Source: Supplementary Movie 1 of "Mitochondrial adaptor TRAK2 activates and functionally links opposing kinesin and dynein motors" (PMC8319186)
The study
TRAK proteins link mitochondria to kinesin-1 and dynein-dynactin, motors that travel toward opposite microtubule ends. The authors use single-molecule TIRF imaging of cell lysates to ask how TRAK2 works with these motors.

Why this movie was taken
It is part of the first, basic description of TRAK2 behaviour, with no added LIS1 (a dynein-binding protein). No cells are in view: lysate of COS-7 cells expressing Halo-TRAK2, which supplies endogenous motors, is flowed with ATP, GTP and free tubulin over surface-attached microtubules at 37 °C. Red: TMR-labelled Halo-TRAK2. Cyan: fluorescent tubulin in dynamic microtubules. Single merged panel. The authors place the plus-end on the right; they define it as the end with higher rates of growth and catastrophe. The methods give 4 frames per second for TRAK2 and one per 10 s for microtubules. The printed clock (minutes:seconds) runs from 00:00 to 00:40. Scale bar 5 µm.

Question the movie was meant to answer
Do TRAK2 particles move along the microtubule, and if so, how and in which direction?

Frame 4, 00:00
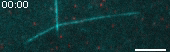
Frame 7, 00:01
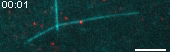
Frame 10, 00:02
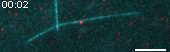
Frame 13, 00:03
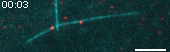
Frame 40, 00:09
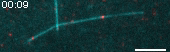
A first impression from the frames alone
The runner stalls beyond the crossing, not at it, then resumes in the same direction at full pace. Seen: the TRAK2 complex passes the second microtubule quickly. It is then at almost the same place in frames 19 and 23, about 1.2 µm past the crossing, although steady travel covers nearly 2 µm over that many frames. By frame 28 it is moving again. Inference: a motor-adaptor complex is tens of nanometres in size, so direct collision with the second microtubule is a poor explanation for a stall this far beyond it. This weakens the roadblock idea in the notes. Alternatives are a lattice-bound obstacle, a transient kinesin-1 disengagement with TRAK2 tethering the complex, or brief resistance from dynein on the same complex. Resuming in the original direction at an unchanged pace suits a temporary inhibition better than a change of motor.

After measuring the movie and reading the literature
A mitochondrial motor complex halts twice, then resumes
In one movie, one TRAK2 motor complex rests briefly just past a point where two microtubules cross and again about 1.2 µm past it, then continues in the same direction; why it stops was not tested, and hidden gaps between frames mean the movie's clock cannot time the rests exactly.

What is missing comes first: why this complex stops was not tested and cannot be from these files. No motor is labelled, and only one runner meets a crossing.

A motor carrying TRAK2 should run along its microtubule toward the plus-end. The one runner in this movie does so except for a halt after it meets a second microtubule. The first reader placed the halt 1.2 µm beyond the crossing and took this as evidence against a roadblock there.

Frame-by-frame tracking supports half of that. The particle rests 1.22-1.40 µm past the crossing in frames 19-25 and then leaves in the same direction. A stuck spot scatters by only 0.03 pixel, so this rest is real, though it creeps slightly near its end. But the particle was also still in frames 15-17, about 0.4 µm past the crossing axis, moving 0.02-0.03 µm per frame where 15 free-run steps measure 0.11-0.32 µm. This first rest is weak evidence: two steps, and a position uncertain by about a pixel plus unmeasured channel offset. Still, the claim that it sped past the crossing fails.

The clock misleads. Frames come in bursts of four, followed by a hidden gap of about five intervals. The runner jumps about 1 µm at each gap, and unrelated spots lose correlation there (0.30 against 0.61-0.65). Speeds and pause lengths are uncertain about twofold; the second rest lasted roughly 1.3-2.6 s (inference).

Among five other movies, one shows a comparable stall and restart: a Movie 5 runner, with LIS1 added and no visible crossing. So such a stall can occur away from a crossing. Movie 4's runner stops and vanishes instead.

My best guess is a lattice-bound obstacle holding a still-attached complex. Rigor kinesin anchors these microtubules in lysate. TRAK1 makes kinesin-1 pause more often and may help it wait. Against this, single kinesins usually detach at small obstacles rather than pause, and no obstacle is visible. Kinesin release with TRAK2 tethering, dynein drag, and a particle encounter all remain open; nothing moves backward.

Two dim spots appear at the junction as the runner passes, and the runner looks brighter while resting than later. Neighbour light and clipping confound this, so shedding is not shown.

The paper does not discuss this event, but its Methods split runs at pauses of at least 1 s. I did not view Supplementary Fig. 7. This is one ordinary pause of a known kind; the useful warning is not to read speeds from Movie 1's clock.

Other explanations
(1) Kinesin disengages while TRAK2 or dynactin holds the lattice: about 22%. For: TRAK2 diffuses in this assay (Fig. 1c); TRAK1 tethering published; late creep in rest 2. Against: f19-22 move 0.00-0.02 µm per frame, more locked than diffusing.

(2) Brief opposition by dynein on the same complex: about 12%. For: TRAK2, kinesin and dynein co-migrate (Fig. 5). Against: no backward step; about 3% minus-end runs without added LIS1; untested, no motor label.

(3) Particle encounter or mechanical link at the crossing: about 12%. For: two dim spots appear there with the runner, and the runner looks brighter while resting and dimmer later. Against: the nearer spot is about 0.7 µm from rest 2, long for a protein tether; brightness is confounded by neighbour light and clipping.

(4) Acquisition artefact only: under 4%. Gaps distort speed and duration but do not give near-zero steps within blocks; the control spot is still.

(5) Different particles in f19 and f23: under 2%. Continuous bright spot in every frame; the f22-23 gap step is only 0.07 µm.

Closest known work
Nearest opened: PMC7305210 (passages). Same: an adaptor of the same family raises transient kinesin-1 pauses and is proposed to let kinesin wait at obstacles. Differs: TRAK1, labelled purified kinesin, and molecules passing crossing microtubules were excluded. Left as new: only a single TRAK2 example near a crossing, cause unknown.

PMC6783262 (passages opened): multi-kinesin cargos pause and pass obstacles; single kinesins detach at small ones. No TRAK.

PMC10011603 (passages opened): TRAK1/2 with both motors; syntaphilin anchoring stalls motors; complexes pausing over 1 s left out of velocity analysis. No crossing passage among those read.

Not opened, search listings only: PMC3965211 (Kif15 switching at intersections); PMC5347089 (kinesin-1 at microtubule defects).

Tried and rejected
Rejected: stall caused by frame gaps alone; f19 and f23 being different particles; second rest on a visible stuck spot (the off-track spot at x 65, y 18 is about 5 px from the track). Withdrawn from my first draft: the flat statement that runner brightness shows no loss; brightness is higher during the rests and confounded. Could not be run: true timestamps, channel registration, pre-stall speed from more than one in-block step, dependence on motors, pauses at other crossings. A first polynomial path failed near the crossing and was replaced by one with 0.36 px residual. The first Movie 5 script crashed and was rerun.

